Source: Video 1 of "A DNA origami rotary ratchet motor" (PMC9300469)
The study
The authors build a nanoscale rotary device from DNA origami: a pedestal, a triangular platform with three obstacles, and a 550 nm rotor arm held at a central pivot. Pedestals are fixed to a glass coverslip by biotin-neutravidin bonds. An alternating electric field along one fixed, non-rotating axis can be applied through electrodes in the liquid. No cells are present.

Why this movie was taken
It is an example of one single particle, filmed by TIRF microscopy with the field first off, then on (the paper gives 5 Hz square wave, 20 V, with the first 10 s off). Left: raw fluorescence video, labelled "off" or "on"; the bright spot comes from dyes (Cy5) at the rotor arm tip, and the yellow cross is the tracked tip position. Right: cumulative angular displacement of the tip in degrees (axis ×10^4) against original frame number, with a dashed vertical line near frame 2500. Recorded at 250 frames per second, 10,082 frames, 40.328 s; every second frame is shown (8 ms apart). No scale bar.

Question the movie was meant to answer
How does the rotor arm tip move without the field and with it, and does its motion differ between the two?

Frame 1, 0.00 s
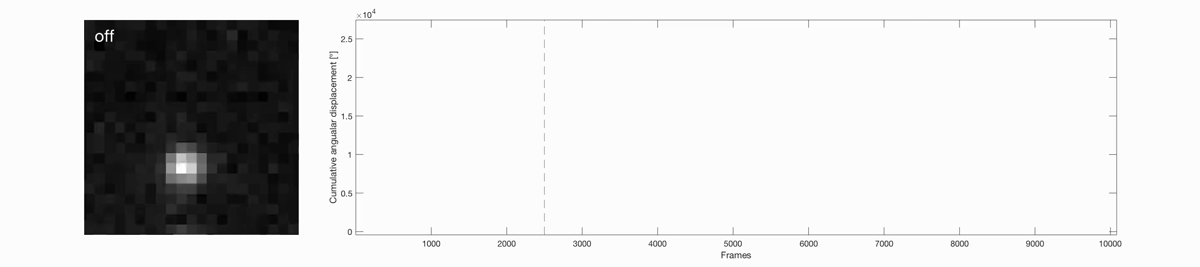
The machine is one DNA origami motor, built from bundled double helices. A pedestal tethered to the glass by biotin-neutravidin carries a triangular platform, and a 550 nm arm turns about a central pivot. Water molecules constantly buffet the arm, so it should rotate by Brownian motion. The three obstacles on the platform probably act as energy barriers, where the arm must bend or tilt to pass, so it would dwell between them and hop across at random. At equilibrium, such hops cannot favour either direction, even if the barriers are asymmetric.

The experiment will test what happens when energy is supplied. DNA's negative charge lets an alternating field push the arm back and forth, but a field along one fixed axis does not itself prescribe a direction of rotation. Any sustained turning one way would have to come from the motor's own asymmetry, including how it sits relative to the field axis.

The motor is now undriven, with the field off and no displacement yet plotted. Its Cy5-labelled tip appears as a single compact, diffraction-blurred spot, so the tip swept little during this exposure. The spot does not resolve the arm or obstacles, and one frame cannot distinguish dwelling in a well from slow diffusion or sticking.

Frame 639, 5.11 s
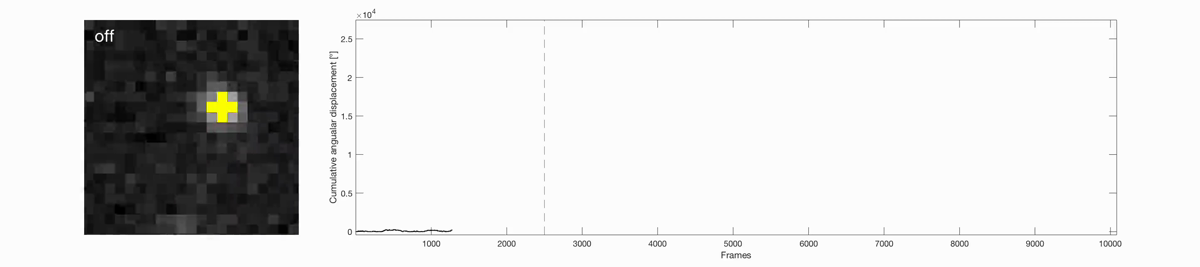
The undriven motor is turning freely but getting nowhere. Its arm rests for several tenths of a second up to about a second on one side of the pivot, jittering by up to about 90°, crosses within roughly 0.2 s to nearly the opposite side, and later returns the way it came. It makes this round trip twice and by 5.11 s has crossed a third time. That rules out an arm permanently stuck to the glass or platform, one of the options left open earlier. The cumulative angle rises to about 200-250° on each crossing and falls back to zero, so not one full turn is completed. This is what thermal motion should give: forward and backward steps cancel because no energy is supplied to favour either.

Rests separated by quick crossings favour hopping between preferred angles over smooth rotational diffusion. Two main resting sides stand out, where three obstacles might have suggested three wells; a related origami rotor without such obstacles also has two energy minima about 180° apart (PMC11066961). A second spot that comes and goes at the edge is probably a neighbouring motor's tip; the tracker does not follow it, so it should not affect the trace.

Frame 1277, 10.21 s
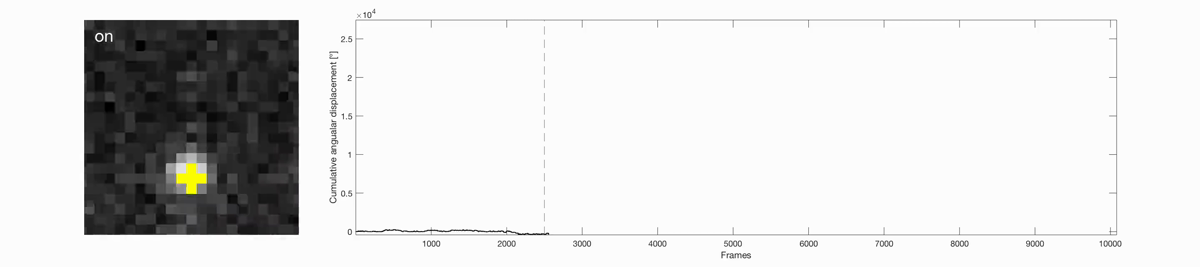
The motor spent nearly all of this interval undriven and kept hopping thermally. Its arm used the same two roughly opposite sides of the pivot as before, plus a lesser resting angle about 90° from one of them. Then, between about 8.1 and 8.7 s, it slid backward by more than a full turn, from about +80° to -350°, through a sector it had mostly avoided, and rested there, one turn behind its starting orientation. This is its only full turn without power, and it opposes the earlier small rises. Rare, unrewarded turns of this kind are what an unpowered rotor should show. The repeated orientations strengthen the case for preferred resting angles, probably set by the obstacles and the platform.

The field has now been on for about 0.2 s, roughly one cycle at 5 Hz. In that time the arm swung about 160° forward and then back to where it had been at switch-on, so the flat-looking trace hides a full back-and-forth. Such a swing is what alternating pulls on the charged arm should cause, but the undriven arm made similar excursions. One cycle is too short to show bias, which must appear as displacement accumulating over many cycles.

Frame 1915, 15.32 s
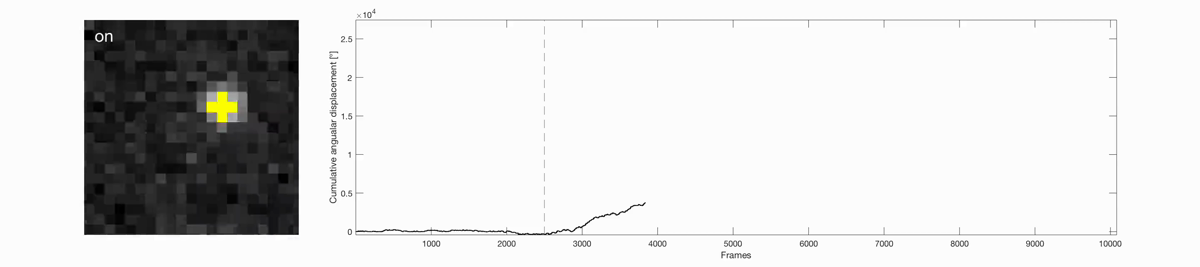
The motor has switched from aimless wandering to net rotation in one direction, clockwise as displayed. Over about 5 s of driving, roughly 25 cycles at 5 Hz, its arm accumulated about 4,100°, or 11 turns, against about one turn of drift in 10 s undriven. The Cy5 tip now alternates between two roughly opposite sides of the pivot in step with the 5 Hz drive, which it never did undriven. The field therefore pulls the charged arm across at most reversals and sets the timing.

The gain is uneven. Within the first second the arm climbed about one and a half turns, which only recovered its undriven backward slide, and then slipped back by some 250° near 11.4 s. A steep run from 11.5 to 12.7 s gave about five turns in six cycles, followed by a slower climb with small reversals. Cycle by cycle, the arm either completes one forward turn (about 11 cycles) or ends near where it began (about 15). Thermal noise and the barriers therefore probably decide whether the second half of a swing goes onward or back.

Because the field only alternates along one axis, the direction probably comes from the motor's asymmetric energy landscape and its orientation to that axis, a ratchet-like mechanism. In a similar origami rotor, tilting a two-well landscape with a misaligned alternating field lowers one barrier and raises the other, favouring one direction (PMC11066961). One particle cannot rule out a stray rotating field component or flow.

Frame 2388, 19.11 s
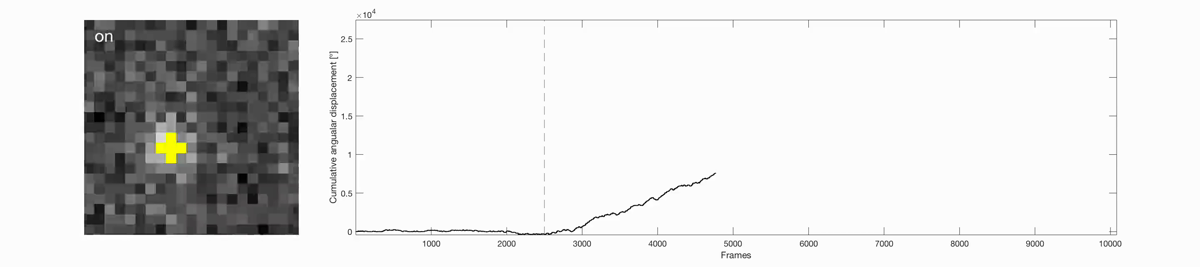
The driven motor keeps turning the same way and now does so more consistently. Its arm gained nearly another 4,000° in 3.8 s, about 11 turns, which took roughly 5 s of driving before. If every reversal carried the arm half a turn forward, it would make one turn per cycle; averaged over about 19 field cycles it makes a little over half of that. Roughly 12 cycles each yield a whole forward turn, about six yield nothing net, and one goes backward.

Progress is still uneven. The arm slips back by about three quarters of a turn between 15.7 and 15.95 s, with the Cy5 tip seen stepping backward through intermediate angles, then climbs fastest, near 0.85 turn per cycle, until about 17.1 s. It stalls until about 17.75 s, rocking between one favoured side and a point short of the other, and resumes. Slips and stalls probably mark cycles in which thermal kicks sent the arm back over a barrier or failed to carry it across, as expected of a noisy ratchet.

Bias that persists through these failures weakens the case for a lucky thermal run, though not for flow or a stray rotating field. The tip stands out less from background, probably through Cy5 bleaching, but remains trackable.

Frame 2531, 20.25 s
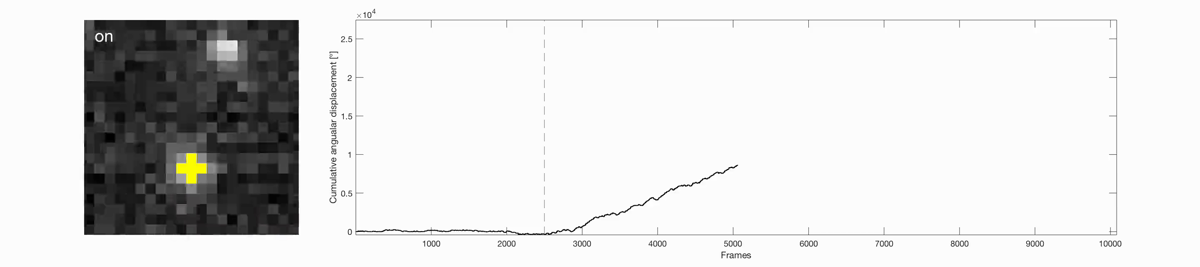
The motor keeps turning the same way at its established average pace, gaining roughly 1,000° (about three turns) in 1.1 s, or a little over half a turn per field cycle. The bias is neither fading nor visibly strengthening.

The arm advances in bursts: it nearly stalls from about 19.2 to 19.45 s, climbs until about 19.9 s, dips slightly near 20.0 s, then resumes. During the stall the Cy5 tip still swings between the two favoured sides, so the arm obeys the field but comes back each time without gaining a turn. From 19.7 s onward, the tip occupies a similar sector when viewed about once per cycle, even while the total angle rises. The field therefore returns the arm to a favoured side at a given phase, while thermal motion and the obstacles probably decide whether it arrives there by completing a turn or by swinging back.

The tip stands out more in some views than in others, but its signal against the background noise is still declining, as bleaching would give.

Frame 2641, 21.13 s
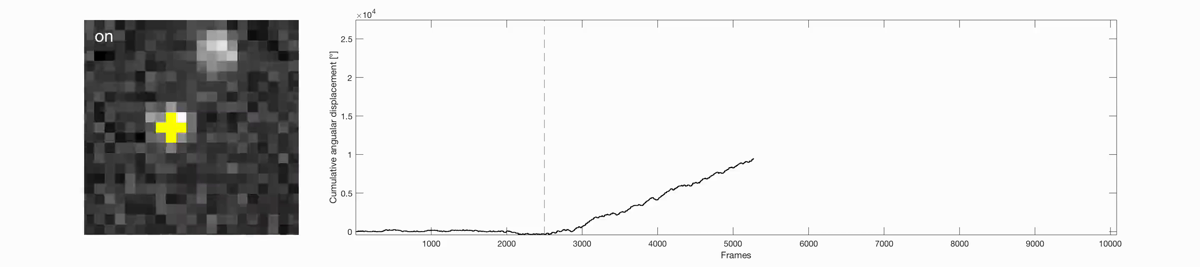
The motor keeps turning the same way with no visible loss of bias, gaining about 750° (a little over two turns) in 0.9 s. Over roughly 4.4 field cycles, that is still about half a turn per cycle. Its arm climbs in small steps, with brief near-stalls around 20.45, 20.7-20.85 and 21.1 s, each a backward swing of well under a quarter turn, and no sustained slip. This fits a thermally noisy ratchet in which some cycles carry the arm over a barrier and others do not.

The Cy5 tip visits several sides of the pivot, so the arm is sweeping the full circle, not just rocking between two wells. Views almost three cycles apart, at nearly the same field phase, find the tip shifted by roughly 45-90°. The field therefore selects a side, not an exact angle: around each favoured side the arm still spreads over tens of degrees, as a thermally jostled arm in a shallow well should.

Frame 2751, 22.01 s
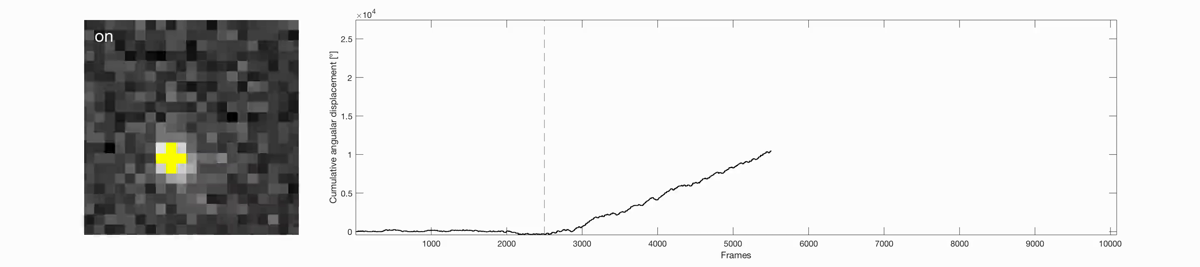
The motor keeps turning the same way at an almost unchanged average rate, gaining about 1,000° (nearly three turns) in 0.9 s. It made little net progress until about 21.25 s, then climbed steadily, and by 21.57 s the Cy5 tip appears on roughly the opposite side of the pivot.

Since switch-on, the arm has made about 30 net turns in 12 s, or half a turn per cycle. One full turn per cycle would mean that each reversal flips the arm forward by half a turn, so the motor achieves about half of this ideal. The shortfall is mostly not backward rotation: about half the cycles so far gave a whole forward turn and nearly all the others ended where they began, with only one clear backward turn. In those empty cycles the arm probably swings out and back the same way, or fails to clear an obstacle. In a similar rotor, cycles without net progress likewise limit the speed (PMC11066961). The steady bias still does not exclude flow or a rotating field component.

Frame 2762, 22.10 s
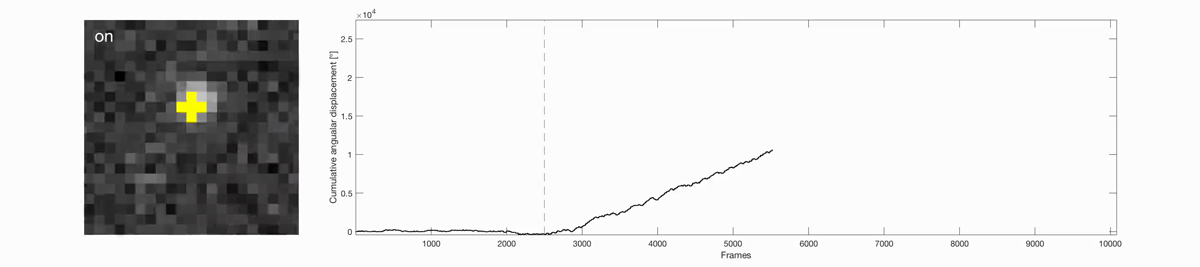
The arm has just swung from one favoured side of the pivot most of the way toward the other, in about 0.09 s. That is slightly less than one half-period of the field, so the field reversed at most once. The Cy5 tip moved by about 105° in the motor's usual direction, and the cumulative angle rose by a similar amount, so the swing was forward.

A forward swing in this time is what I would expect if one reversal pulls the charged arm away from its old alignment and the motor's asymmetry favours one way round. The timing supports this: judged by the arm's rhythm over the whole drive, it should change sides about then. It is short of a half-turn, though, so the arm may not yet have settled on the far side, and thermal motion alone also carried the undriven arm between opposite sides.

The tip's spot is now dimmer and more spread, perhaps because the arm is still moving or has tilted within the TIRF field. The path between the two positions is unresolved.

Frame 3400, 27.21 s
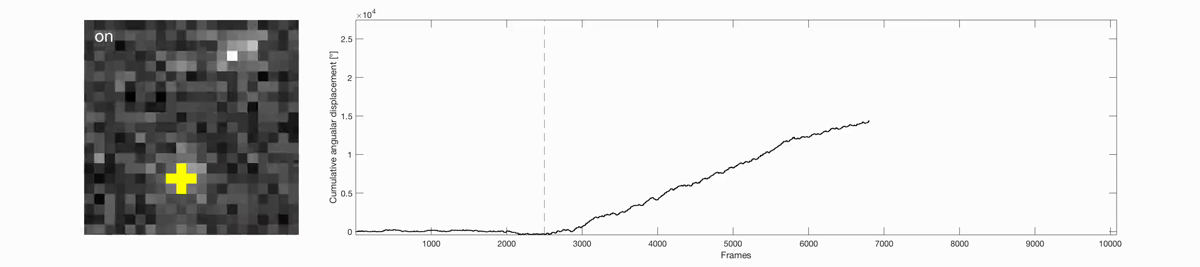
The motor keeps turning the same way but has lost some pace. Its arm gained roughly 3,800° (between ten and eleven turns) in 5.1 s, or 0.4 turn per field cycle, in two unequal phases. Until about 23.2 s it climbed fast, near 0.8-0.9 turn per cycle, close to the half-turn-per-reversal benchmark. It then slowed sharply, and over the last 4 s averaged only about 0.3 turn per cycle, in small steps with no large slip.

In the slow phase more cycles end with nothing gained. The Cy5 tip still changes sides in step with the field in most views, so the drive has not failed; the arm is mostly swinging back the way it came. At the start it also stayed put: from about 23.3 to 23.5 s on one side, then to about 24.1 s near the other, whichever way the field pointed. Trapping behind an obstacle or transient sticking could explain that, and a run of chance failures the rest.

The tip is now faint against background noise, with about a third of its contrast at the start of driving, and the neighbouring spot has faded too. Bleaching is the simplest cause, though mistracked swings could now distort some of the trace.

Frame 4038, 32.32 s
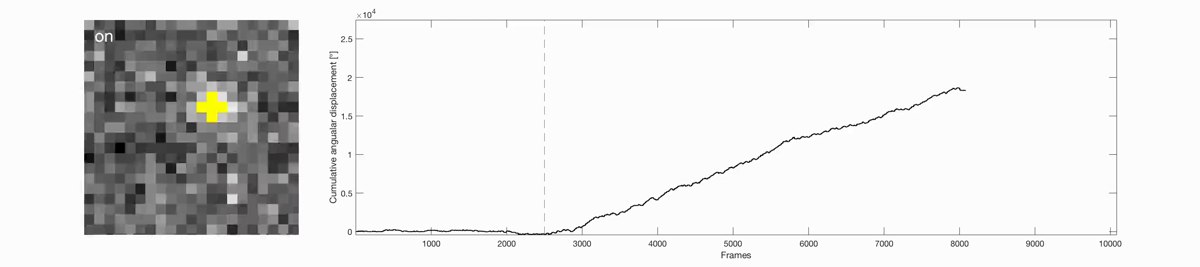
The motor has recovered from its slowdown and keeps turning the same way. Its arm gained roughly 4,000° (about 11 turns) in 5.1 s, or 0.43 turn per field cycle. It climbed modestly at first, stalled from about 28.65 to 29.3 s, then advanced near 0.6 turn per cycle until about 31.9 s. During the stall the Cy5 tip kept changing sides in step with the field, so the arm was being pulled across and returning each time, not stuck.

This recovery argues against a lasting loss of drive, leaving chance runs of empty cycles as the likeliest cause of the slow phase, with brief trapping adding to it. Near 32 s the cumulative angle drops by slightly less than a turn. That may be a real backward turn, with thermal motion carrying the arm over a barrier the wrong way while powered. But the sampled views just before and after show the tip on nearly the same side, and the tracker briefly lost it in between, so a tracking error is just as possible.

Since switch-on, the arm has made about 52 net turns in 22 s, still about half a turn per cycle. The tip's signal against noise stays low, consistent with bleaching.

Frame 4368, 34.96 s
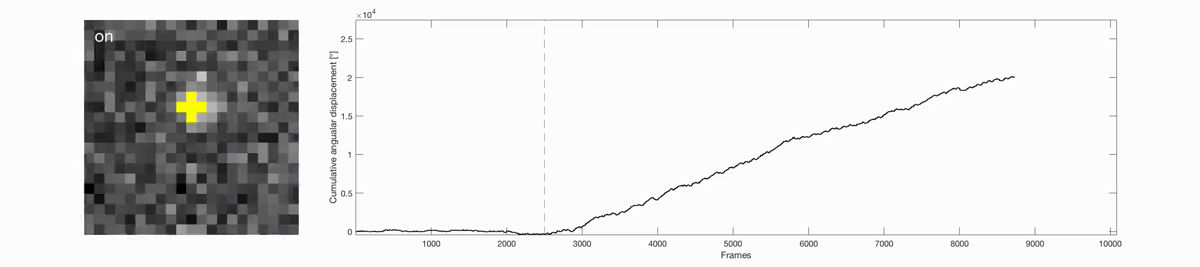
The motor keeps turning the same way, but more slowly. Its arm gained about 1,750° (nearly five turns) in 2.6 s, or roughly 0.37 turn per field cycle. The plotted angle regained its earlier height by about 32.6 s and climbed until about 34.0 s. The arm then swung back by roughly 230° over 0.2 s, recovered by about 34.45 s, and made only small steps. Such reversals, well under a full turn, do not reset the bias; the arm probably crossed a barrier the wrong way and was carried forward again within a cycle or two.

The Cy5 tip still appears on several sides of the pivot, and views 11 cycles apart, nearly at the same field phase, find it shifted by roughly 80-130°. Across the interval, though, it sits on the side expected for the field phase in most views. The field therefore chooses a side without fixing the angle, and obstacles and thermal motion probably decide how far and which way round each swing goes. At 33.6 s the tip is smeared, perhaps because the arm was swinging during the exposure.

Since switch-on, the arm has made about 57 net turns in 25 s, slightly below half a turn per cycle.

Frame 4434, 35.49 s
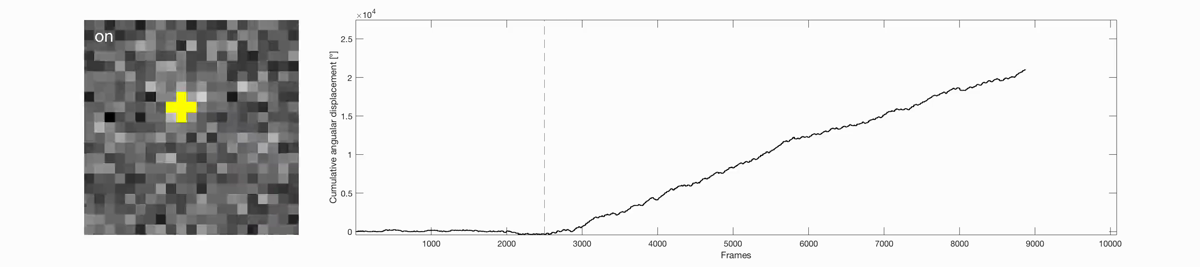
The motor has sped up and is turning the same way at close to one turn per field cycle. Its arm gained roughly 900° (two and a half turns) in 0.53 s, about 2.7 cycles at 5 Hz, with no slip visible. That is near the half-turn-per-reversal benchmark and well above the recent pace: for the moment no cycle is wasted.

The arm's positions fit this. From about 35.0 s the Cy5 tip advances in the forward direction at every closely spaced view, by between about 25° and 200° each time, and never appears to step back. It changes sides in step with the field throughout. Each reversal probably pulled the charged arm across, and the obstacles then favoured completing the turn over swinging back. At 35.13 s the tip was smeared and between the two favoured sides, perhaps because the arm was crossing.

The run shows what the motor does when every reversal succeeds. A burst this short could still be a lucky run of forward crossings.

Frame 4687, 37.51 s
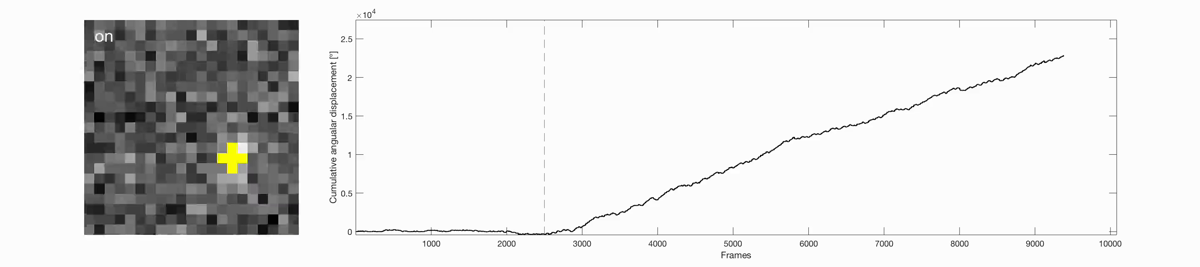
The motor has settled from its burst back to its long-run pace, still turning the same way. Its arm gained roughly 1,800° (about five turns) in 2.0 s, or half a turn per field cycle. The burst carried on until about 35.8 s, followed by slower, small steps until about 36.8 s and then a moderate climb, with no large slip. The burst was therefore probably a favourable run of crossings, not a lasting change in the motor.

Views 1.01 s apart, almost exactly five cycles at 5 Hz, should share a field phase. In three of four such pairs the Cy5 tip returns to nearly the same sector, although the arm made two or three net turns between them. In the fourth, it ends on roughly the opposite side. This strengthens loose alignment with the field: each phase probably sets a favoured sector, while thermal motion and the obstacles decide which way round the arm gets there, or whether it gets there at all. Seven views remain a small sample.

Since switch-on, the arm has made about 64 net turns in 27.5 s.

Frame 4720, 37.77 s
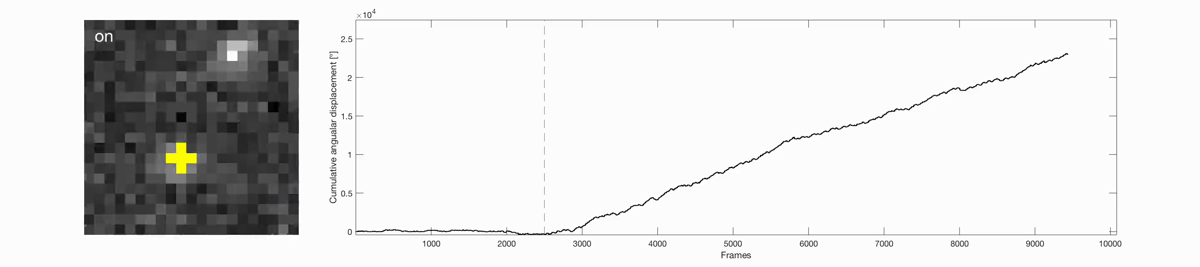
The motor spends this short interval on a swing out and back, so it gains little. Its arm is only about 130° further on after 0.26 s, or 1.3 field cycles at 5 Hz, and the total is now near 23,000°. A cycle that nets almost nothing is a normal part of its half-turn-per-cycle average, so this is not a new change of speed.

The Cy5 tip shifted along one side of the pivot by 37.60 s, appeared roughly opposite by 37.69 s, and then returned to near its 37.60 s sector. Successive field reversals probably pulled the charged arm across and back. The cumulative angle rose by about 240° to a peak near 37.66 s and then fell by about 100°, so the return was backward: the arm retraced part of its path and did not complete the turn. The path between views is still not fully resolved.

The tip looks dim beside a neighbouring spot that has brightened sharply. Scaling of each frame to its brightest point exaggerates this, but the tip's contrast against noise is low throughout this part, as expected after long Cy5 bleaching.

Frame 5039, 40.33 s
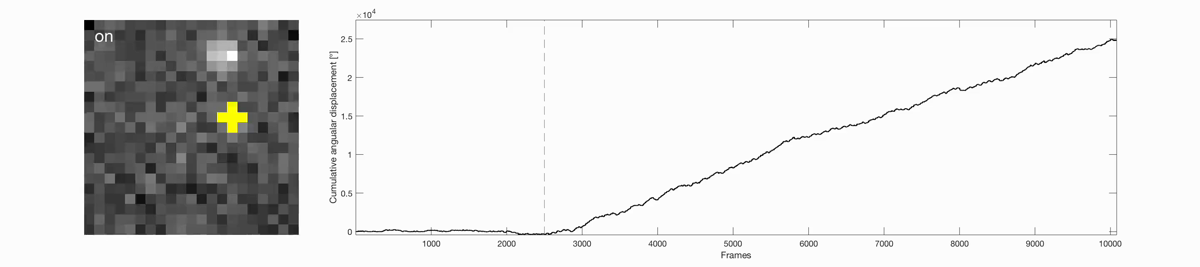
The driven motor reaches the end still turning the same way, gaining about 1,900° (roughly five turns) in 2.6 s, or 0.4 turn per field cycle. Its arm advanced until about 38.25 s, made almost no net progress for the next 0.8 s (four cycles), then climbed again until about 40.05 s.

In this stall the arm was held: the Cy5 tip stayed near one favoured side in nearly every view from 38.3 to 39.0 s, making only short, partial excursions toward the other when the field reversed. This differs from stalls in which the arm swung fully across and back, and suggests trapping behind an obstacle or brief sticking. The arm then let go by itself, and from about 39.1 s the tip again alternated sides with the field. In the last 0.2 s the tip is too faint to follow reliably, and the final position and flat end of the trace are uncertain.

Overall, the arm made about 70 net turns in 30 s driven, against about one turn of drift in 10 s undriven. About half of its 150 cycles gave a full forward turn and nearly all the rest gave none. That fits a noisy ratchet, but excluding flow or a rotating field component requires motors at different orientations.

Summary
A DNA origami pedestal is tethered to glass and carries a 550 nm arm, whose Cy5-labelled tip reports its angle. Water molecules kick the arm constantly, and the platform's three obstacles probably create energy barriers. With the field off (0-10 s), the arm hopped between two main, roughly opposite resting sides and made no progress beyond one backward turn at 8.1-8.7 s. Once the alternating field pulled on the negatively charged DNA, the tip began to change sides in step with the 5 Hz drive. The arm gained about one and a half turns in the first second, slipped back briefly near 11.4 s, then turned persistently one way, clockwise as displayed. It reached about 7,600° by 19.1 s, 20,000° by 35 s and 25,000° by 40.3 s: roughly 70 net turns in 30 s, or just under half a turn per cycle. About half the cycles gave one whole forward turn, nearly all the others none. Progress came in bursts (22.0-23.2 s; 35.0-35.8 s), a slow phase (23.2-27.2 s), stalls (17.1-17.75, 28.65-29.3 and 38.25-39.05 s) and brief slips. This fits a noisy ratchet: the field supplies energy and timing, thermal motion probably helps the arm over barriers, and the motor's asymmetry relative to the field axis probably selects the direction.

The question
The movie answers clearly for this particle. Without the field, the arm moves freely but gains nothing: it visits different angles, with no rhythm at 5 Hz. With the field, the same arm follows the reversals and accumulates rotation in one direction, as the plots at 19.11, 22.10, 34.96 and 40.33 s show. Slips, stalls and empty cycles show that chance still acts on the driven arm. The movie only partly addresses why it turns that way. A fixed-axis field does not itself prescribe a direction, and this one motor cannot exclude flow or a stray rotating field component. Two companion movies of the study make those less likely: another motor turned the opposite way when driven, and a third changed direction as the field axis was rotated. In a related rotor, a fixed-axis alternating field misaligned with a two-well landscape is enough to rectify the motion, even without designed obstacles (PMC11066961). The obstacles' role here is therefore inferred.

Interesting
1. The half-turn-per-cycle average hides an almost all-or-nothing choice: roughly 75 of 150 cycles completed a forward turn, some 73 ended where they began, and about two went backward. The totals are well supported, the count of individual cycles less so, and the cause is a guess. Varying frequency and voltage while recording the path within each cycle would test whether empty cycles are swings back or failures to leave.

2. Not all stalls are alike. Near 29 s the arm kept crossing with the field and returning; near 38.6 s it stayed mostly on one side despite the field. I am fairly sure of the contrast, but not whether an obstacle or sticking to the surface held it. Backward slips are also uneven in quality: the one near 15.8 s can be followed step by step, while the one near 32 s spans a moment when the faint tip was lost. Brighter labels, and motors with altered or no obstacles, would separate these.

3. The driven tip occupies one side for about half of each cycle and the opposite side for the other half, with a spread of tens of degrees. The alignment is well supported; how the two sides relate to the field axis is unknown, since neither axis nor phase is recorded. Comparing the favoured sides and direction with a known axis, in motors at many orientations, would test whether orientation sets direction.

